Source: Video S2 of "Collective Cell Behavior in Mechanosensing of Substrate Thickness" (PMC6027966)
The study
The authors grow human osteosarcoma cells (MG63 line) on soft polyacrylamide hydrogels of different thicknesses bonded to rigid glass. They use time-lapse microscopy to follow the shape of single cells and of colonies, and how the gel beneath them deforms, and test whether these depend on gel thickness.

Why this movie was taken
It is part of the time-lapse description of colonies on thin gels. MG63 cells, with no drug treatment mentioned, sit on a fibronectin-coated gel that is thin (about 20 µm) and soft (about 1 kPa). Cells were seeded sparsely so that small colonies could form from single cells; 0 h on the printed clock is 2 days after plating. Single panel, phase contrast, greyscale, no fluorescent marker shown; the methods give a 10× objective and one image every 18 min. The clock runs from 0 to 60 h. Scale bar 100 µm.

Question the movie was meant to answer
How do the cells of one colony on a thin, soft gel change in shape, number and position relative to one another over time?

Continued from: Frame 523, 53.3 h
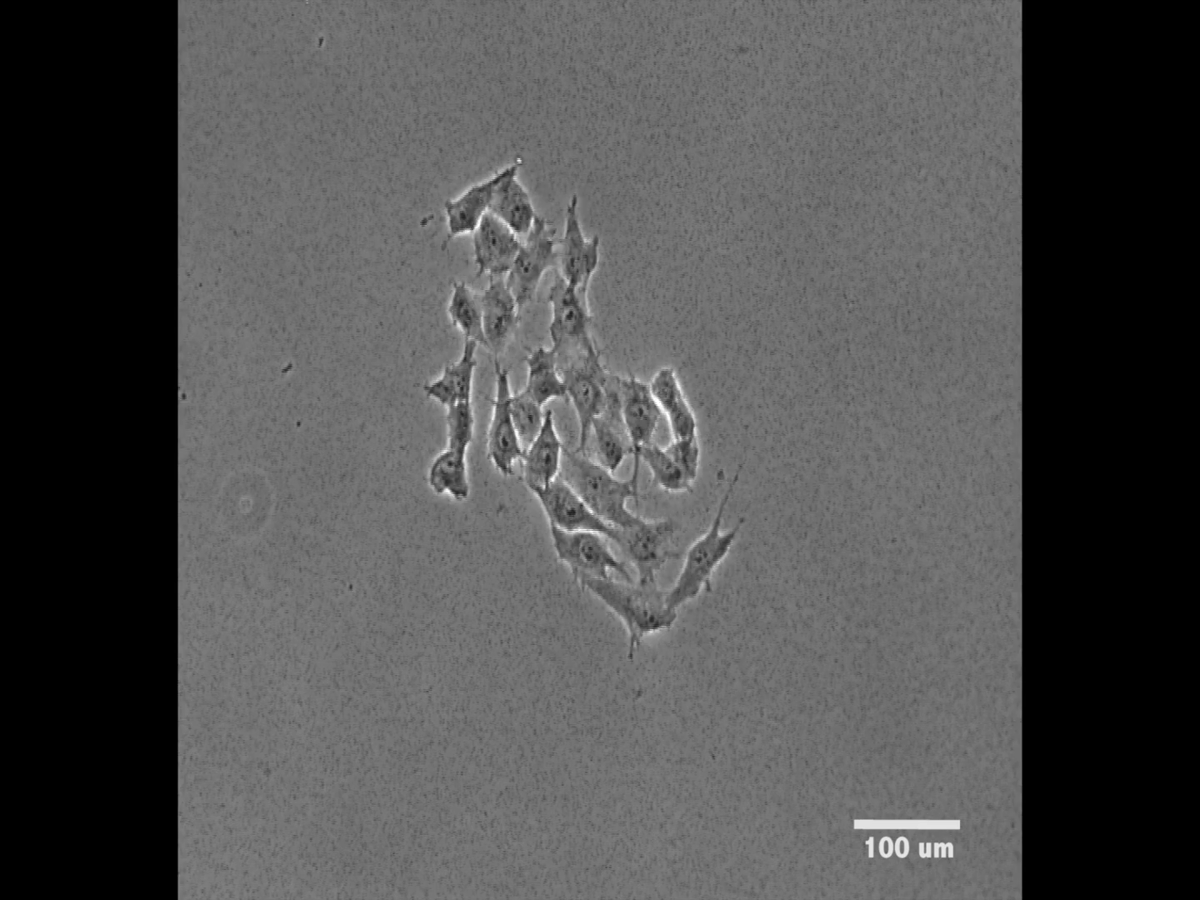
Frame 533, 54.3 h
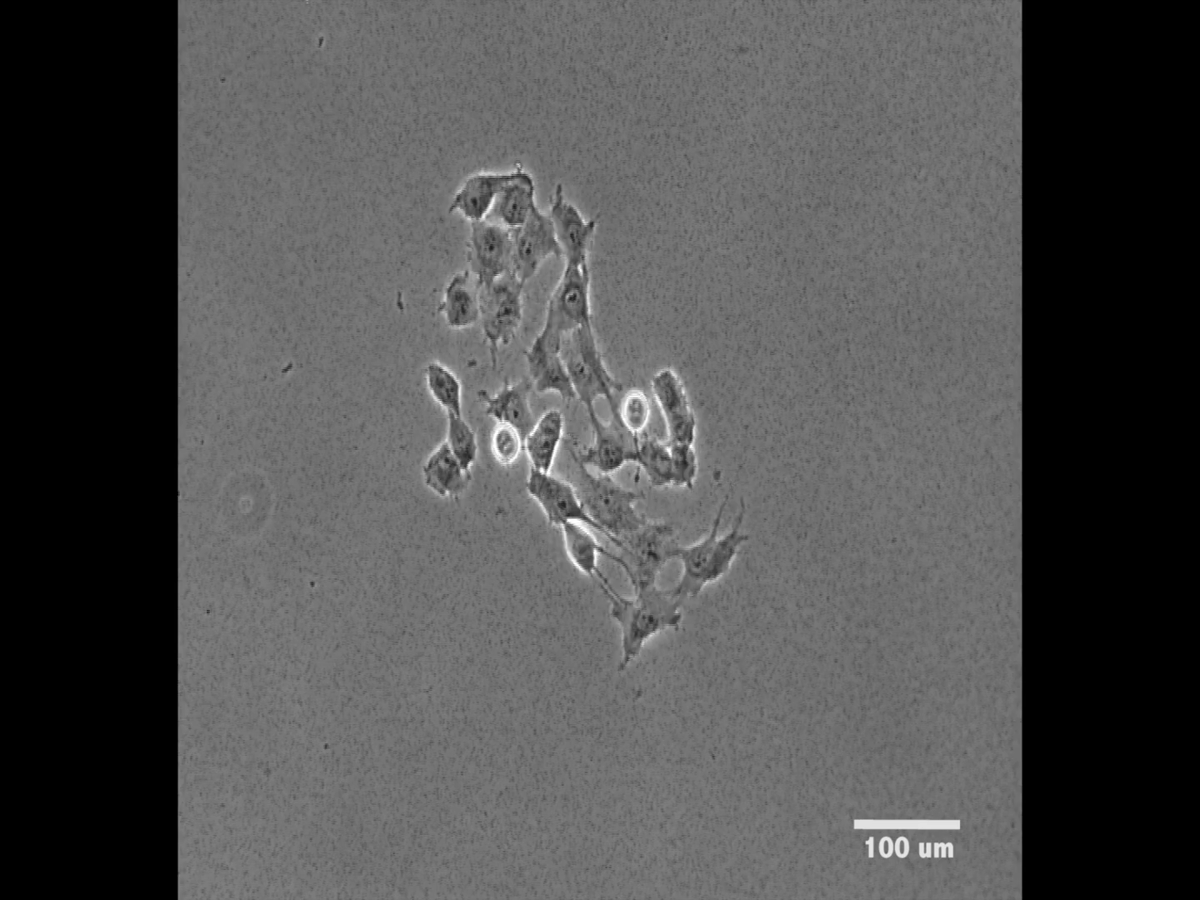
The colony's division round is not over, as two more cells round up together, so my earlier "finished" was premature. The spindle-shaped inner left cell and the angular cell inside the right-hand hook shorten and lose their points by 54.0 h, and both are bright spheres by 54.3 h. Dark material inside them could be condensed chromosomes, and mitosis is likely given earlier roundings, but no daughters have formed yet. The count stays near 28–30.

Meanwhile the left file breaks free by 53.6 h: its top cell recoils and rounds off from the narrow bridge, leaving a gap of about 35 µm, while its members stay joined. This supports weak contact at the bridge, probably broken by contraction. The upper group also parts from the inner left cells, leaving the right-hand chain and its lengthening tails as the main link.

Lower down, the left-edge cell shrinks to a bright spindle on long tethers, perhaps also rounding. The forked lower right cell closes against its inner neighbours, enclosing an oval gap.

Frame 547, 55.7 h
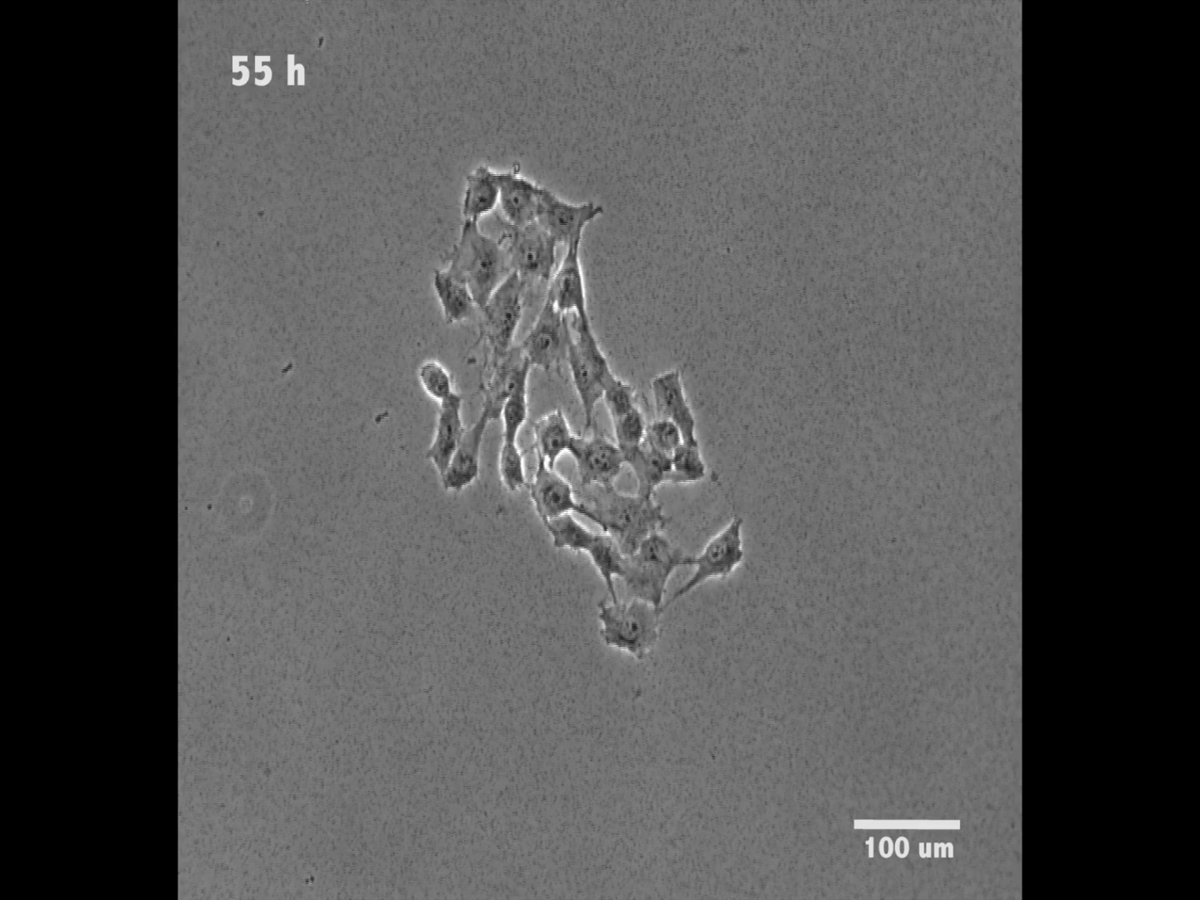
The colony completes three more divisions, and the respreading daughters help turn its broken chains back into a connected network. The two spheres were mitotic: the left one has two lobes by 54.5 h, and the right one becomes a narrow, bright pair by 54.8 h. The tethered left-edge cell was indeed rounding; it is a sphere with dark internal material, probably chromosomes, at 54.5 h and two lobes by 54.8 h. All three pairs are flattening by 55.2 h, bringing the count to about 31–33, so adhesion recovers within an hour or so.

The right daughters form a file joining the upper chain to the hook, while the left pair lines up below its inner neighbour. The detached left file rejoins as one member extends a long process to the inner left cell, which also meets the upper group. The break was therefore temporary. At the lower end, cells pull in spikes and part to thin links, probably through adhesion release and contraction.

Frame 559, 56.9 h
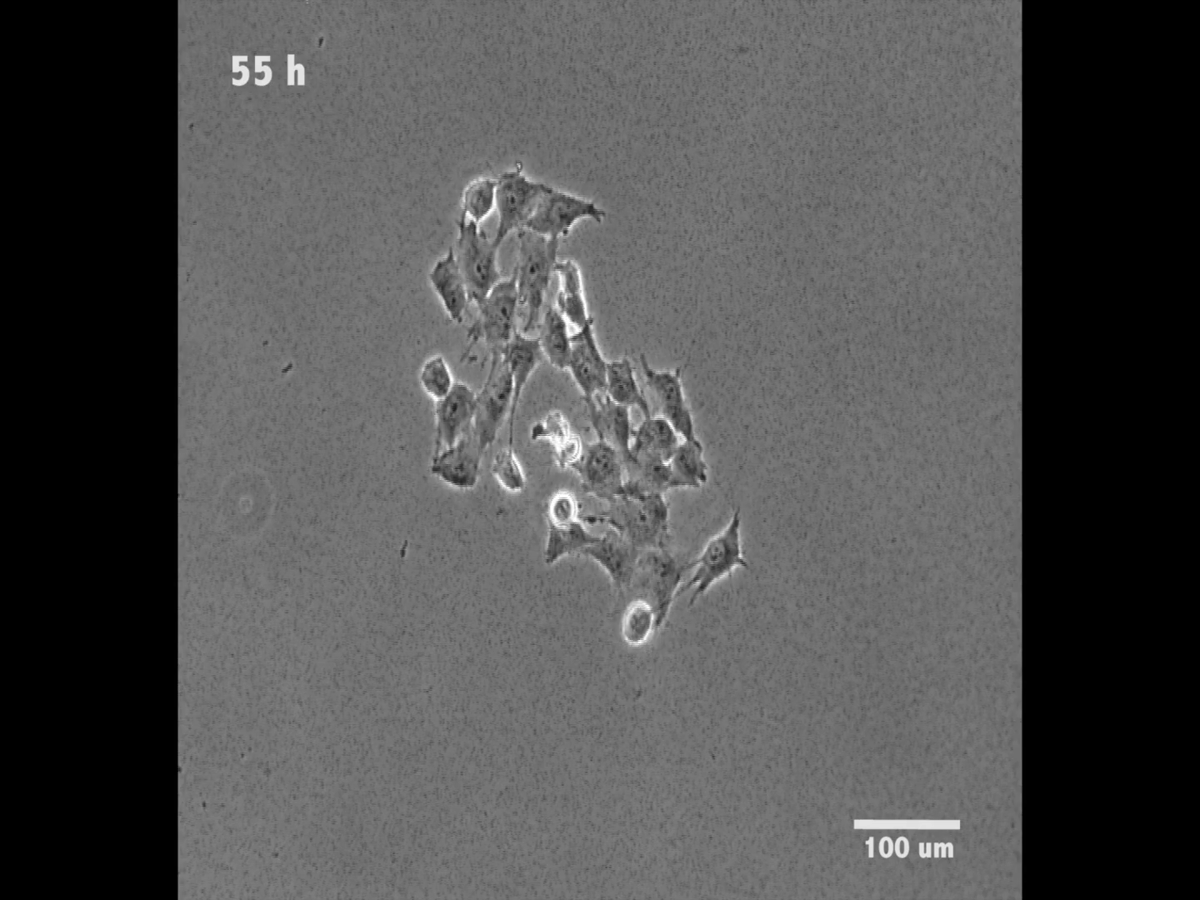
The third division round is still running, with four more cells rounding up within about four imaging steps, while the links across the colony's middle are lost. A cell in the upper right-hand chain goes from a sphere to two lobes, then to two elongated daughters already respreading between their neighbours. The upper inner cell beside the central gap rounds and becomes a bright, blebbed cluster, probably cytokinesis. The cell below it stays a sphere on a thin strand, and the bottom cell pulls in its spikes and rounds last; neither has daughters yet. The count is about 33–35.

The lower sphere and the left-hand pair let go of each other in the same step, at 56.3 h, so either could have broken the link. The pair separates then: one body draws upward while the other rounds at the end of a roughly 80 µm tether, probably retraction rather than mitosis so soon after its birth. The upper inner cell rounds only afterwards, at 56.6 h; its threads to the pair then disappear and the opening stays wide. The left file's link instead thickens as a cell body occupies it, and cells spreading lower down close the small oval gap.

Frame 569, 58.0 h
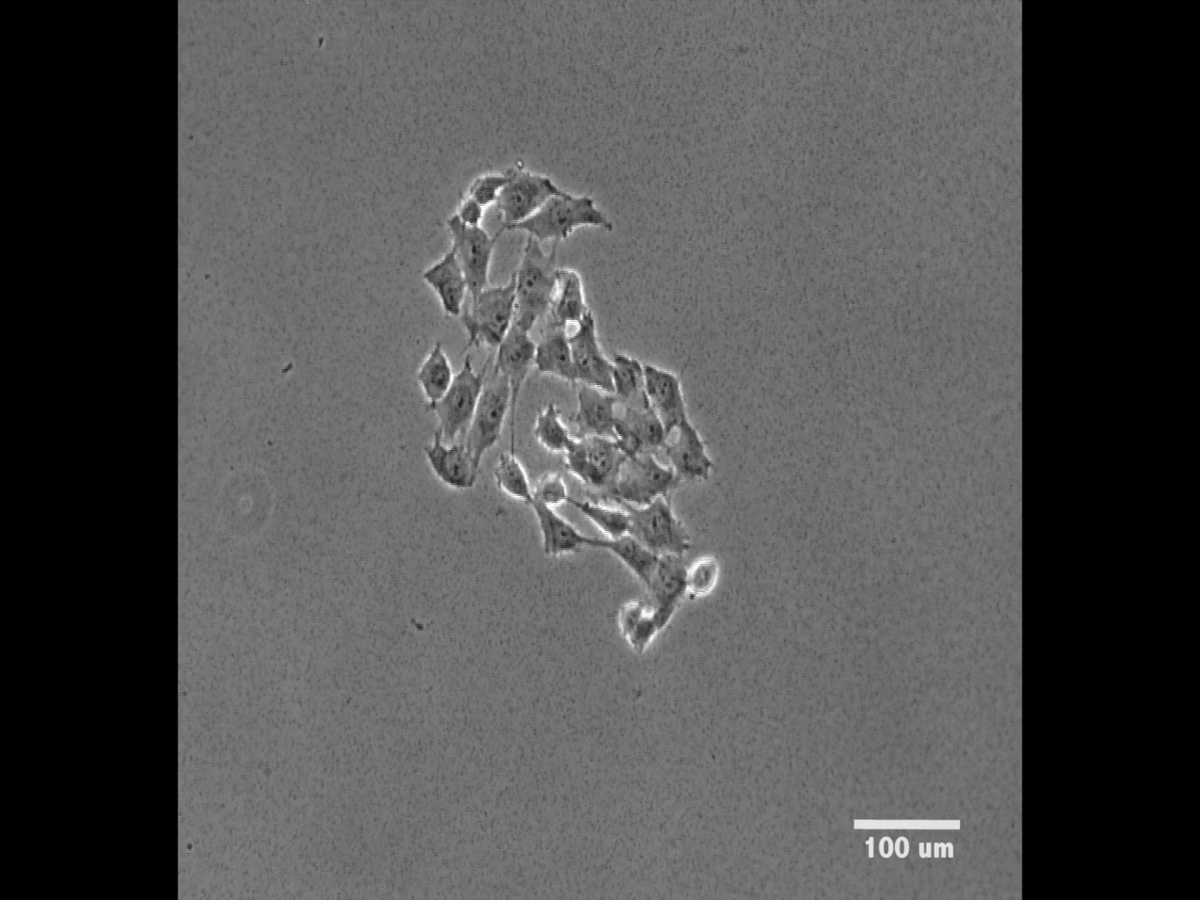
The colony is finishing several of these divisions over about three imaging steps, and the new cells help close the ring around its middle. The blebbed inner cluster was in cytokinesis: it resolves into two lobes, then small flattening cells. The sphere below it also divides, leaving one compact daughter and one elongated along the neighbouring cells. A top-arch cell rounds, splits and leaves two small dark cells by 58.0 h. The bottom cell becomes lobed by 57.7 h, probably still in cytokinesis. The count is about 36–38.

The tethered left-hand cell stays single and becomes spindle-shaped, supporting retraction over mitosis. Its lower end now meets the compact daughter and neighbouring cells, so the central gap is bridged below as well as above; respreading probably remade this contact. The spiky cell at the lower right abruptly loses its processes by 58.0 h and is round against the group. Mitosis is plausible given earlier roundings, but it has no daughters yet.

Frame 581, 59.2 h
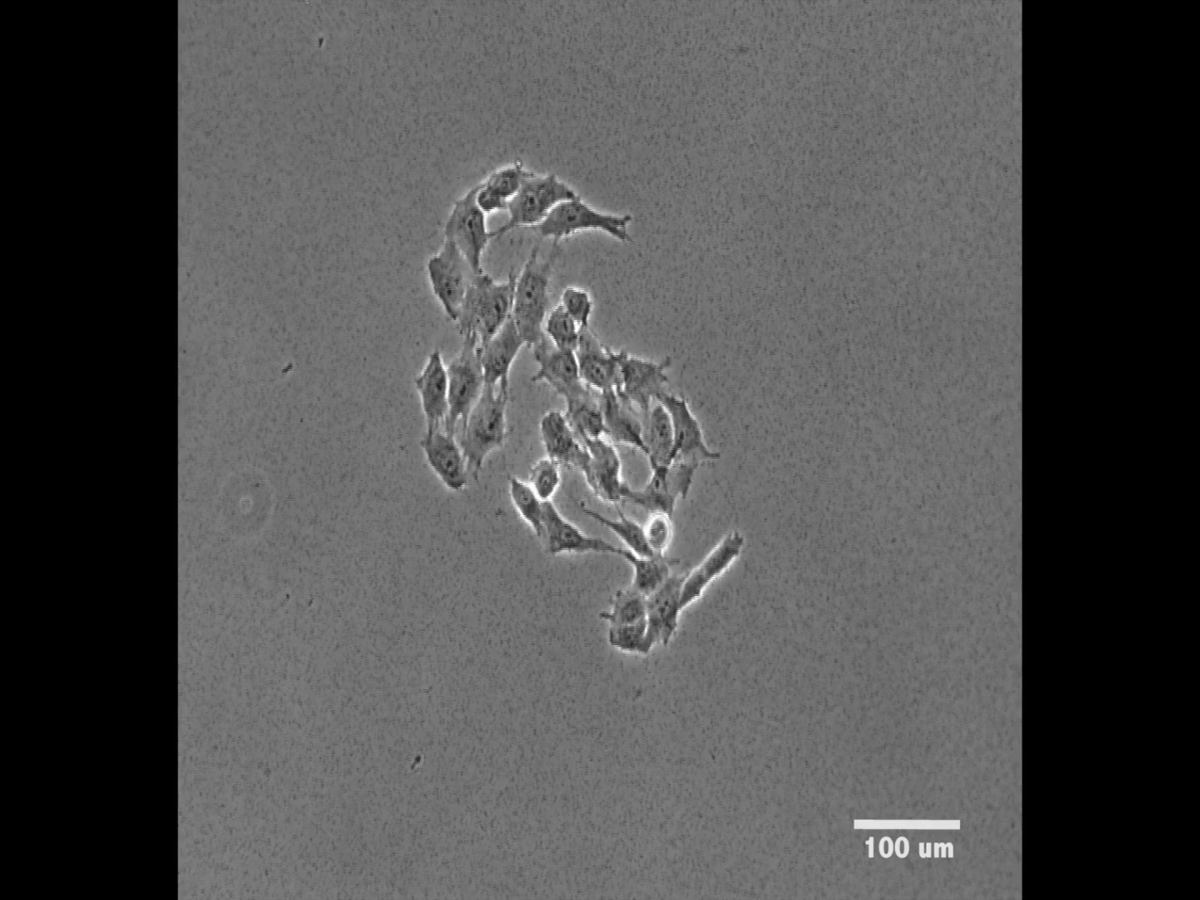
The colony is still dividing while its chains pull apart again, so the ring closed at 58.0 h lasts only briefly. The long thread between the inner left cells and the tethered cell shortens and is gone by 58.8 h. The left side of the central gap then opens, leaving the lower chain joined mainly through the bottom group. Retraction of a weakly held process probably broke this link. The right-hand group also loosens around a growing oval gap.

The bottom cell was in cytokinesis: two flat cells now share a border there. The cell that rounded at the lower right was in mitosis too: it is still a sphere at 58.3 h, splits into two joined lobes at 58.5 h, and its daughters stretch end to end into a rod about 90 µm long, pointing outward. They regain their grip within about two imaging steps. An angular cell above the bottom group shrinks from 58.8 h and is a sphere at 59.2 h, probably entering mitosis. About 37 cells are present, still a shifting network rather than a sheet.

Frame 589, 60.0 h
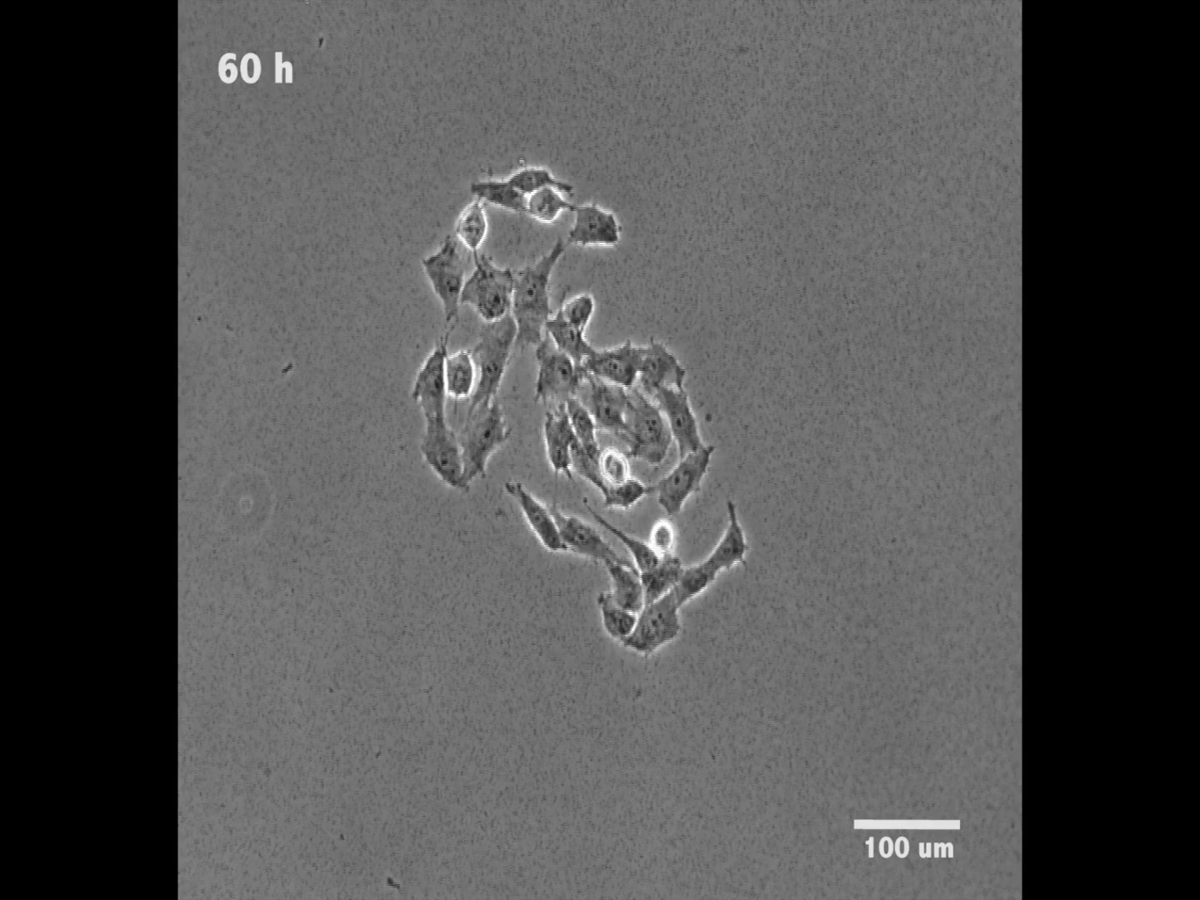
The colony ends the movie still dividing and still trading contacts. The sphere above the bottom group has no daughters yet. A cell in the right-hand group rounds from 59.5 h, and three more, two in the top arch and one on the inner left, become bright and compact almost together at the end. The inner left one and the right-hand one are probably mitotic. The tethered arch cell first drew into a thin tail, so simple retraction is possible. The lower right daughters flatten but stay joined end to end.

A cell spreads into the right-hand oval gap, but a curved cleft opens beside it. The compact daughter briefly bridges to the lower chain, then moves up, leaving at most threads.

About 37 cells remain from roughly six, a doubling about every 23 h. Growth here yields a shifting network, not a sheet; whether gel thickness causes this needs the thick-gel comparison.

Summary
MG63 cells grip fibronectin through integrins, pull with actomyosin and hold neighbours through weak, easily remade contacts. About six flat cells start in a patch of 110 by 130 µm. At first only edge protrusions turn over. A first run of six divisions (about 4.5–15 h) doubles the number to 12 while area grows only by about a third, and the cells then spread to about 180 µm wide by 23.7 h. Internal gaps open near 24.5 h, and a trio breaks away by 28.2 h. A second run of eleven divisions (about 29–38 h) brings the count to about 23, and daughters and protrusions reconnect the groups. The colony then stretches to about 455 µm by 49.8 h, mostly through migration and spreading. A third run from about 51 h to the end leaves about 37 cells in shifting chains. Contraction probably opens gaps and protrusion closes them, but forces were not measured. The printed clock shows 5-hour marks, each left on screen for about 2.5 h; they appear within about 0.8 h of the times used here.

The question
The movie answers this clearly for one colony. Cells begin as flat polygons touching on several sides (0 h, still largely so at 23.7 h). By 47.1 h many are elongated, with tapered processes, and by 54.3 and 60.0 h they form files and arcs around open spaces. Shape stays reversible, and dividing cells round up and respread within about an hour. Number rises roughly six-fold, with late counts uncertain by a cell or two. Relative positions loosen from a compact patch to a network, though gaps repeatedly close and detached groups rejoin. The movie alone cannot show whether thickness causes this, having no thick-gel colony and no gel-displacement map. In the same paper's Video S3, another colony on a thin soft gel grows into a continuous oval sheet by 85–94 h, while one on a thick gel stays smaller and more compact. Spreading wide may therefore go with thin gels, but breaking into chains is not seen in every thin-gel colony.

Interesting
1. Divisions cluster at about 4.5–15, 29–38 and 51–60 h. None was seen between 14.5 and 29 h and only two between 38 and 51 h, where unsynchronised cells doubling every 23 h would be expected to give about five and ten. Shared descent could keep cycles loosely aligned. I am moderately confident of the clustering in this one colony, less of the cause. Lineage tracking with a FUCCI cell-cycle reporter, compared with randomised division times, would test it.

2. Files hold end to end while parting from side neighbours (the breakaway trio at 28.2 h, the left file at 53.3–54.3 h). Junctions may be stronger at tips, or pulling may align cells. The pattern is clear, the mechanism a guess. Cadherin imaging with traction microscopy, plus cadherin knockdown, could separate these.

3. Some links fail near rounding cells (28.8, 56.3 h), and respreading daughters later bridge gaps (37–39, 55.7, 58.0 h). In other cells, CDK1–cyclin B1 triggers loss of kindlin and so of focal adhesions at mitotic entry (PMC9106588), so mitosis could remodel the network. But the trio and the ring had parted before the 28.8 h roundings, so confidence is low to moderate. Blocking mitotic entry with a CDK1 inhibitor and counting breaks and rejoinings would test it.

